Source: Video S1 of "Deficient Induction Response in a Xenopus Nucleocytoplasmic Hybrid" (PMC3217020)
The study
The authors combine egg cytoplasm of one frog species, Xenopus laevis, with the sperm nucleus of another, Xenopus tropicalis, and ask how well egg cytoplasm and foreign nucleus work together during embryonic development. Such an embryo is called a cybrid.

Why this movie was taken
It compares, side by side, three kinds of embryo all made from X. laevis eggs, seen from the animal pole. Top: normal diploid (X. laevis egg, X. laevis sperm). Middle: haploid control (egg nucleus inactivated by UV, X. laevis sperm). Bottom: haploid cybrid (egg nucleus inactivated by UV, X. tropicalis sperm). No fluorescent marker is mentioned; the embryos show their natural dark pigment. A white star is added to the right of an embryo when the authors score the onset of gastrulation (stage 10). One image every 4 min at about 26°C, 150 frames (about 10 h), played at 10 images per second. No clock or scale bar is given.

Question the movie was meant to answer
How do the course and timing of early development compare among the three kinds of embryo?

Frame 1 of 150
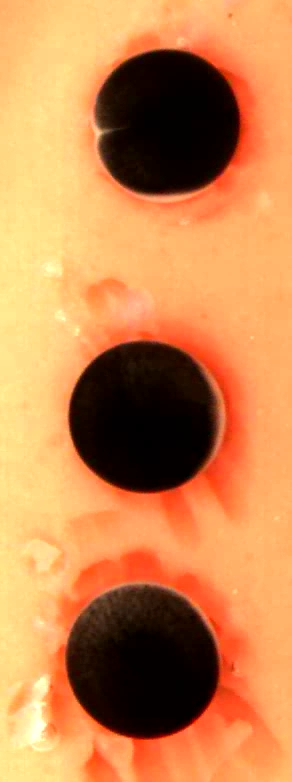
Three large single cells, all X. laevis eggs, are at or near the start of cleavage. Egg cytoplasm supplies nearly everything needed at this stage: yolk, maternal mRNAs and proteins, membrane stores, and the Cdk1-cyclin B oscillator that times division. In normal Xenopus, about a dozen rapid, nearly synchronous divisions run without growth and with little transcription. At the mid-blastula transition, as the ratio of DNA to cytoplasm rises, cycles lengthen and zygotic genes switch on in earnest, and gastrulation later depends on their products. The dark cortical pigment marks the animal half.

The comparison separates two variables. The haploid control has half the diploid's DNA in similar cytoplasm; the cybrid is also haploid, but its genome comes from X. tropicalis. Early cleavage should therefore test mainly the maternal machinery, and later stages how well that machinery works with the foreign genome.

The diploid has begun cytokinesis: a furrow, probably the first, notches its margin, where an actomyosin ring would be constricting and paler new membrane is being exposed. The haploid control and cybrid remain round, with no visible furrow even in the close-up of the cybrid, so they appear uncleaved, though dense pigment could hide a shallow furrow. A small lag could simply reflect fertilization time or UV handling.

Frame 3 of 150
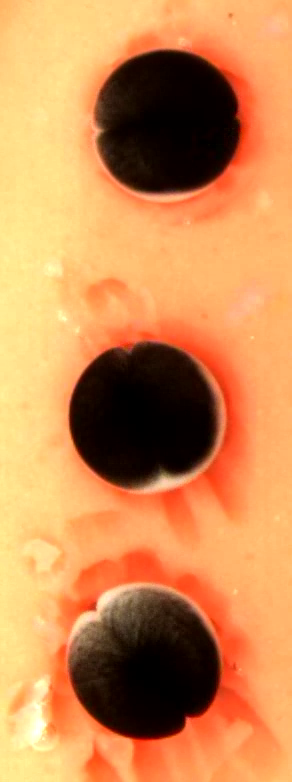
All three embryos are now in cytokinesis, so both haploids have followed the diploid within about 8 minutes. The diploid's furrow indents opposite margins, then its notches soften as the two blastomeres round against each other. The cybrid notches on both sides by the next image, and the haploid control, faintly indented then, has opposing notches one image later. The cybrid is therefore not slower than its haploid control, and a 4-minute difference could easily come from fertilization time.

In Xenopus, falling Cdk1 activity at mitotic exit lets astral microtubules direct RhoA-driven actomyosin contraction at the cortex. The sperm normally brings the centrioles that organize those asters, so X. tropicalis centrioles probably work with X. laevis tubulin and maternal regulators here. Paler surface appears beside the haploid furrows, and pigment streaks converge on the cybrid's furrow, suggesting cortex under tension. Cleavage alone does not show that the foreign genome is being expressed.

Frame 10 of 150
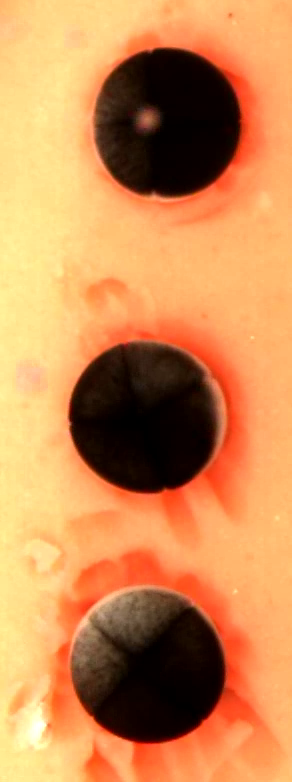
All three embryos have gone through one more cell cycle and are partitioning into four blastomeres. After first cleavage their notches relaxed and the two daughters pressed together. A second furrow then cut across the first at roughly right angles, appearing in the diploid and cybrid by frame 8 and in the haploid control one image later. The interval from first to second cleavage is therefore about 24 to 28 minutes in the two haploids and at least 28 minutes in the diploid, whose first furrow was already under way when filming began. The control's small lag persists without growing, which fits an initial offset rather than a slower clock.

Half the DNA, or a foreign haploid genome, has no detectable effect on cycle length here, as expected if maternal cyclin synthesis and destruction set the pace. The perpendicular furrow implies that centrosomes duplicated and spindles reoriented in the cybrid too.

In the cybrid, and less clearly the diploid, the second furrow separates two paler cells from two darker ones. In X. laevis the paler side is often future dorsal, so this may reflect maternal axis patterning, though lighting could contribute.

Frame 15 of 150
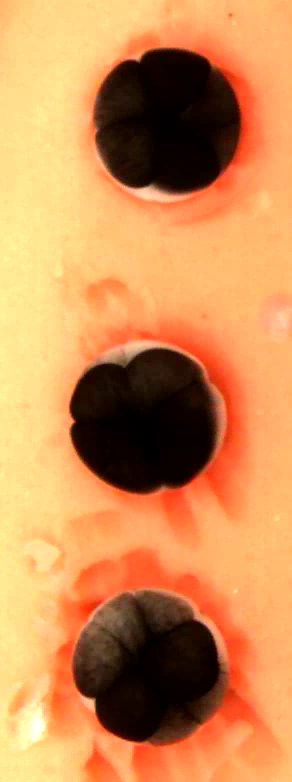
All three embryos have entered third cleavage, taking them from four toward eight cells. They stayed quiet for about 8 to 12 minutes, then the diploid rounded up by frame 13, the cybrid by frame 14 and the haploid control clearly by frame 15. That puts each embryo about 20 to 24 minutes after its second furrow, so half the DNA or a foreign genome still has no resolvable effect on the maternally timed cycle.

In the diploid and control, dark animal cells bulge and draw inward, exposing paler surface at the rim. This fits the normal equatorial division, which cuts smaller animal cells from larger yolky vegetal ones because yolk displaces the spindles toward the animal pole.

The cybrid has two prominent dark cells with less pigmented cells beside them, and its paler half shows an extra radial furrow. Some of its third-cleavage planes are therefore probably oblique or vertical, a variation also seen in normal Xenopus and not by itself evidence of incompatibility.

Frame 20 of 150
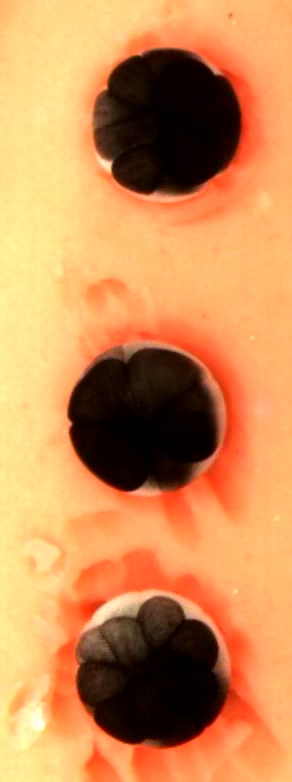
The diploid and cybrid have passed through another interphase and begun fourth cleavage, heading from eight toward sixteen cells. Their blastomeres first flattened against one another and closed the gaps at the rim. The diploid then broke into smaller rounded animal cells by frame 19, and the cybrid abruptly by frame 20. Both are therefore about 24 minutes past third cleavage. The haploid control finished exposing its paler margin by frame 16 and has since stayed compact. At about 20 minutes, and with its established lag, it is not yet overdue. The maternal oscillator still appears to set the same pace with either genome.

In the cybrid, the rounded animal cells now leave a broad crescent of pale surface along the formerly paler side. Some of those cells, if they divided vertically last time, are probably making their animal–vegetal division now, while at least one appears split radially. That would be a reordering of planes rather than a division failure.

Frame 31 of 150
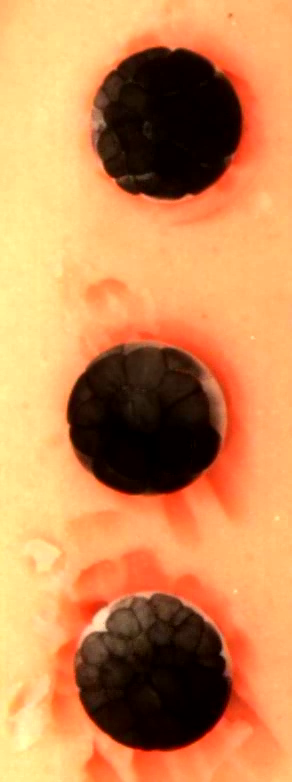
All three embryos keep subdividing their eggs without growing: cells shrink stepwise while each embryo's diameter stays the same. The haploid control completes its delayed fourth cleavage by frame 22, with radial furrows making narrower wedges around the animal pole. The diploid starts fifth cleavage around frames 24 to 25, the cybrid by frame 25 and the control by frame 27. In the cybrid and control, crosswise furrows cut the wedges into inner polar cells and an outer ring. The cells then press back together, and by frame 31 the diploid and cybrid are in their sixth division, while the control is still compact.

Cycles therefore remain about 20 to 24 minutes in all three, and the control's lag of one or two images has not clearly grown. The cybrid's tidy tiers of small cells argue that its unusual earlier planes did no lasting harm. X. tropicalis chromosomes are probably being replicated and segregated by X. laevis maternal proteins, although furrows alone cannot show that segregation is accurate. No embryo shows the cycle lengthening expected at the mid-blastula transition.

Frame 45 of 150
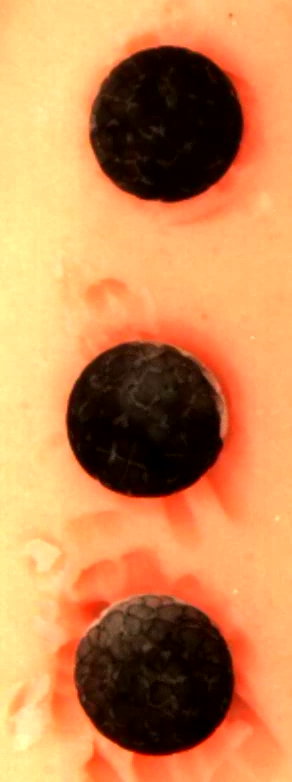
All three embryos keep dividing their egg cytoplasm into ever smaller blastomeres, reaching a many-celled blastula with no clear failure in the cybrid. Each division opens furrows that probably expose fresh unpigmented membrane, so pale streaks flare among the animal cells and then fade as neighbours press together. The flares let the divisions be counted: the sixth, seventh and eighth peak near frames 32, 38 and 43 in the diploid, 34, 40 and 45 in the haploid control, and 33, 38 and 45 in the cybrid. Cycles therefore still last about 20 to 24 minutes. The control remains roughly two images behind the diploid, and the cybrid lies between them or level with the diploid.

The outlines smooth as smaller cells pack together. The cybrid's pale crescent narrows, probably as pigmented animal cells spread toward the rim, although slight rotation could contribute; the control keeps more of its pale margin.

None shows clear cycle lengthening, as expected at the eighth division, a few short of the mid-blastula transition. In normal X. laevis some zygotic transcription is already detectable from about the seventh cleavage (PMC3994770), but the pace still mainly tests maternal machinery.

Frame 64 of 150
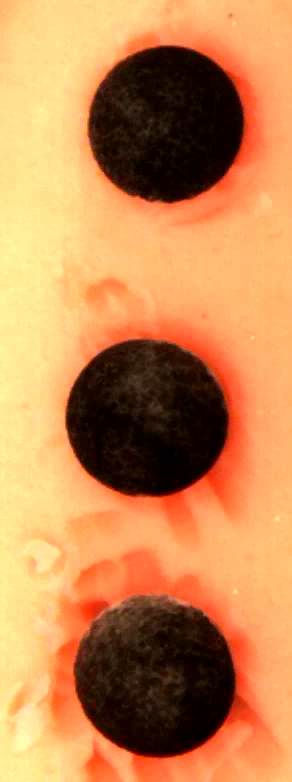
All three embryos have divided their egg cytoplasm into a much finer sheet of animal cells, moving from mid-blastula toward late blastula. Furrow flares still recur in step across each cap, so divisions can be followed although cells are now hard to resolve. The diploid passes its ninth to twelfth divisions, peaking near frames 48, 52, 58 and 63. The control passes only its ninth to eleventh, near frames 51, 56 and 62, and the cybrid its ninth to eleventh, near frames 50, 55 and 60. This explains why the diploid's mesh is finer by frames 58 to 61 while the control still shows distinct small polygons.

From the sixth division to the eleventh the diploid averages about 20 minutes per cycle and both haploids about 22. The haploids therefore fall slowly further behind, the control by about 16 minutes at the eleventh division and the cybrid by about 11. This small slowing is shared, so haploidy, UV handling or egg differences are likelier causes than the foreign genome.

In Xenopus, less DNA delays the mid-blastula transition; the control has half the diploid's DNA and the cybrid only about a quarter, because the X. tropicalis genome is smaller. Extra rapid cycles are therefore possible in both haploids, but none has yet reached the point of testing this.

The pale margins of the control and cybrid shrink, probably through early epiboly, although rotation could contribute. No embryo has been scored as gastrulating.

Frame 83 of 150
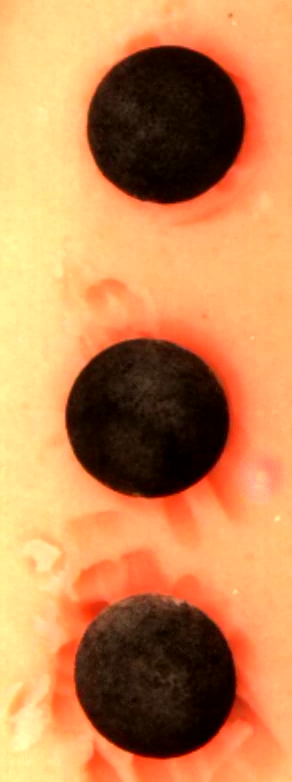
All three embryos refine into late blastulae, and their division rhythm now slows, the hallmark of the mid-blastula transition. The diploid's furrow flares peak near frames 63, 70 and, faintly, 78, so its cycles stretch from about 20 minutes to about 27 and then 33. The control's twelfth and thirteenth divisions peak near frames 68 and 74 to 75, and the cybrid's near 66 to 67 and, weakly, 73, also about 26 minutes apart. Later flares near frame 83 in the control and 81 in the cybrid are too faint to rely on. The diploid's mesh then fades to an almost even surface, as longer, less synchronous cycles and very small cells would produce.

The slowing starts around the twelfth to thirteenth division in all three, so neither haploid shows a clear extra rapid cycle, despite its lower DNA content. This agrees with X. laevis haploids elsewhere, whose cycles also lengthened at the twelfth cleavage, only slightly less than in diploids, while their zygotic transcripts were reduced (PMC5554259).

The cybrid's nuclei should now be transcribing X. tropicalis genes under X. laevis maternal factors, though division timing cannot prove it. Its thin pale rim persists, so any epiboly here is modest. No embryo carries a stage 10 star, so the first strong test of zygotic expression, gastrulation, is still ahead.

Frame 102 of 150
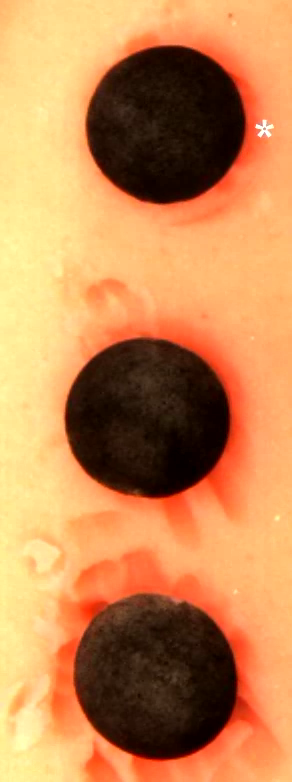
The diploid has now begun gastrulation, the first stage here to depend strongly on zygotic genes: its stage 10 star appears at frame 95, about 6.3 hours into filming. In Xenopus, stage 10 is when bottle cells constrict on the dorsal side and the blastopore lip forms. That lip lies toward the vegetal side, hidden from this view, so the star carries the evidence; the animal cap itself hardly changes.

Neither haploid is scored by frame 102, 28 minutes later. At their twelfth division the control was about 19 minutes and the cybrid about 13 minutes behind the diploid, so both already lag by more than cleavage explains. Because the X. laevis haploid lags too, something the haploids share is a likelier cause than the foreign genome. Halved DNA could weaken or delay zygotic transcription without adding a rapid cycle, as haploid X. laevis made by another method express less of several early zygotic genes (PMC5554259). UV handling of the eggs could also contribute.

The cybrid's cap remains intact and its surface creeps slightly toward the pale rim, which dims, compatible with slow epiboly or a slight roll of the embryo. Whether it gastrulates with its haploid control is still open.

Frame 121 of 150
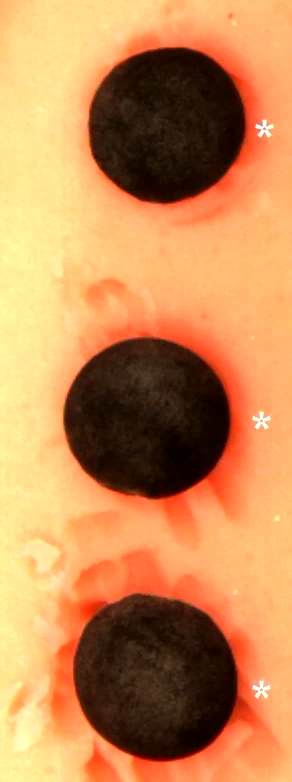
Both haploids have now begun gastrulation, and at indistinguishable times: their stage 10 stars both appear at frame 108, 52 minutes after the diploid's. The lag therefore follows what they share, haploidy and UV treatment, rather than the foreign genome. Slower cleavage had put them only about 13 to 19 minutes behind by the twelfth division, so more than half an hour was added after the cycles began to lengthen, when zygotic genes should be switching on. A later or weaker zygotic programme would fit better than extra rapid cycles, although the movie does not report transcription.

The same study's vegetal-view film agrees: haploid controls and cybrids start together there too, about 50 minutes after diploids. The cybrid's smaller genome thus adds no visible delay. In Xenopus, gastrulation onset needs zygotic transcription, so X. laevis maternal factors are probably activating enough X. tropicalis genes, although the star does not identify them.

The cybrid's cap surface slides almost uniformly toward its pale rim, by about 7% of its diameter, and the rim and its notch disappear as the outline becomes slightly angular. Uniform sliding points to the embryo rolling, perhaps as its weight shifts inside, more than to the cap spreading evenly. Blastopore closure remains hidden, so starting together does not show that they complete gastrulation equally well.

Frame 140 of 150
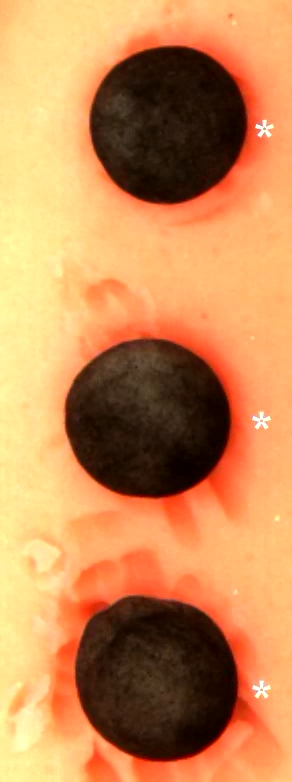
All three embryos are past the onset of gastrulation: the diploid is 3 hours beyond its star and the haploids just over 2 hours. In normal Xenopus, mesoderm and endoderm would now be rolling inward around the blastopore while the animal cap thins and spreads vegetally. What the cap surfaces show is mainly a slow roll: surface marks slide together, by about 5% of the diameter in the diploid and cybrid and 8 to 9% in the haploid control, each in its own direction. Gastrulating Xenopus commonly tilt as cells moving inside shift the blastocoel and the centre of gravity. The control rolls toward its last pale marginal notch, which is gone by about frame 131, and the cap lightens as a different region faces up. The spreading of epiboly may continue beneath this but cannot be separated from it. The diploid stays smooth, with a paler patch turning into view on one side.

The cybrid changes shape most. From about frame 131 the side toward which its cap has been sliding develops a shoulder, bordered by a shallow curved crease by frame 140. Uneven tissue movement or buckling of the cap over a shifting blastocoel is possible, but so is pressure from its surroundings. The cap remains intact, so this is a first visible difference from its haploid control, not proof of failed gastrulation.

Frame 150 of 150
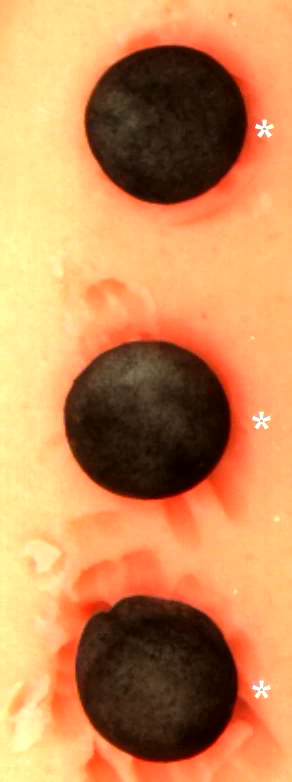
All three embryos remain intact and are probably in mid to late gastrulation, but the cybrid's shape continues to diverge from its controls. The crease beside its shoulder sharpens into a marginal notch, clearest from about frame 147, setting off a lobe. The cap surface beside it has now stopped sliding, so the deepening looks like local folding rather than the embryo rolling. In the same study's vegetal-view film, cybrids develop deep grooves around an open blastopore and fail to close it, so impaired involution is a plausible cause here, though outside pressure or a shifting blastocoel remains possible. One embryo seen from above cannot tie this fold to the foreign genome.

The diploid broadens slightly along one axis, by about 3%, and the haploid control stays nearly round as its pale patch brightens. Both changes are compatible with cap spreading or slight rotation.

Overall, maternal machinery sets a similar early cleavage pace in all three, only slightly slower in the haploids. Both haploids then reach stage 10 together, well after the diploid, so the foreign genome adds no visible delay to the start of gastrulation. Any effect of it would show in how gastrulation proceeds, and blastopore closure is hidden in this view.

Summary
X. laevis egg cytoplasm runs early development in all three embryos, probably through a maternal Cdk1-cyclin oscillator, stored proteins and membrane. First cleavage begins at 0-8 min (already under way in the diploid) and second at about 28-32 min. Later cycles take about 20-24 min, with third cleavage at 48-56 min, fourth at 72-80 min and fifth at 92-104 min. Pale furrow flares then let divisions be counted to about the thirteenth. From the sixth to the twelfth, cycles average about 21 min in the diploid and 22-23 min in both haploids, leaving the control about 19 min and the cybrid about 13 min behind. Cycles then stretch to about 27 min in all three, and to about 33 min in the diploid (frames 63-78), marking the approach to and passage through the mid-blastula transition; zygotic transcription itself is not reported.

The diploid is scored as gastrulating at 6.3 h, and the haploid control and cybrid together at 7.1 h. All remain intact to 9.9 h, and their caps slowly roll. The cybrid develops a shoulder from about 8.7 h, which deepens into a marginal crease. Blastopores are out of view.

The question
The three embryos develop alike through early cleavage, with no resolvable difference in cycle length (frames 1-31) and no visible cleavage failure afterwards (frames 45-83). Both haploids then lose a further 11 min or so over the next six divisions. They separate clearly at gastrulation: the diploid's star appears at frame 95 and both haploids' at frame 108, 52 min later. The cybrid therefore follows its haploid control, so the X. tropicalis genome adds no visible delay; the shared lag fits haploidy, with UV treatment as an alternative. The companion vegetal film gives the same order, with a lag of about 50 min.

The movie answers the timing clearly for these embryos, to within a frame or so and relying on the authors' stars. It answers the course of development only partly: there is one embryo per type, and blastopore closure cannot be seen. In the companion film cybrids start gastrulation on time with their haploid control but fail to close their blastopores.

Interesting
1. Most of the haploids' 52 min lag arises after cleavage slows. Only about 13-19 min is present at the twelfth division, and all three lengthen their cycles at about the same division (frames 63-78), so an extra rapid cycle is not evident. Weaker or later zygotic transcription in haploids could explain it; haploid X. laevis do express less of several early zygotic genes (PMC5554259). Yet haploids made by irradiating sperm rather than eggs developed at a rate similar to diploids (PMC6288844), which keeps egg UV in play. I am confident of the lag, fairly confident of the division count, unsure of the cause. Nuclear imaging, transcription timing and UV-treated eggs restored to diploidy would test it.

2. The cybrid's late crease lies near the side that was paler at the four- to eight-cell stage (frames 15, 45, 150). If that side is dorsal, involution may be abnormal there. This is speculative: the cap surface slid toward that side by roughly an eighth of the diameter between frames 102 and 140, so different tissue now lies at the edge, and outside pressure could also fold it. Dye-marking the pale cells, vegetal filming and sections of several cybrids and haploid controls would test it.

3. All three embryos look wider by the end, the diploid by about 8% and the haploids by roughly 6-7%, although the diploid had gained only about 2% by frame 31. Most of the diploid's gain comes between frames 31 and 83, as the blastula forms. Blastocoel inflation or flattening under gravity could do this. I am moderately sure of the widening and unsure of any ranking, because pale rims blur the early outlines. Side-view volumes, with and without blocking Na+/K+-ATPase, would separate these explanations.

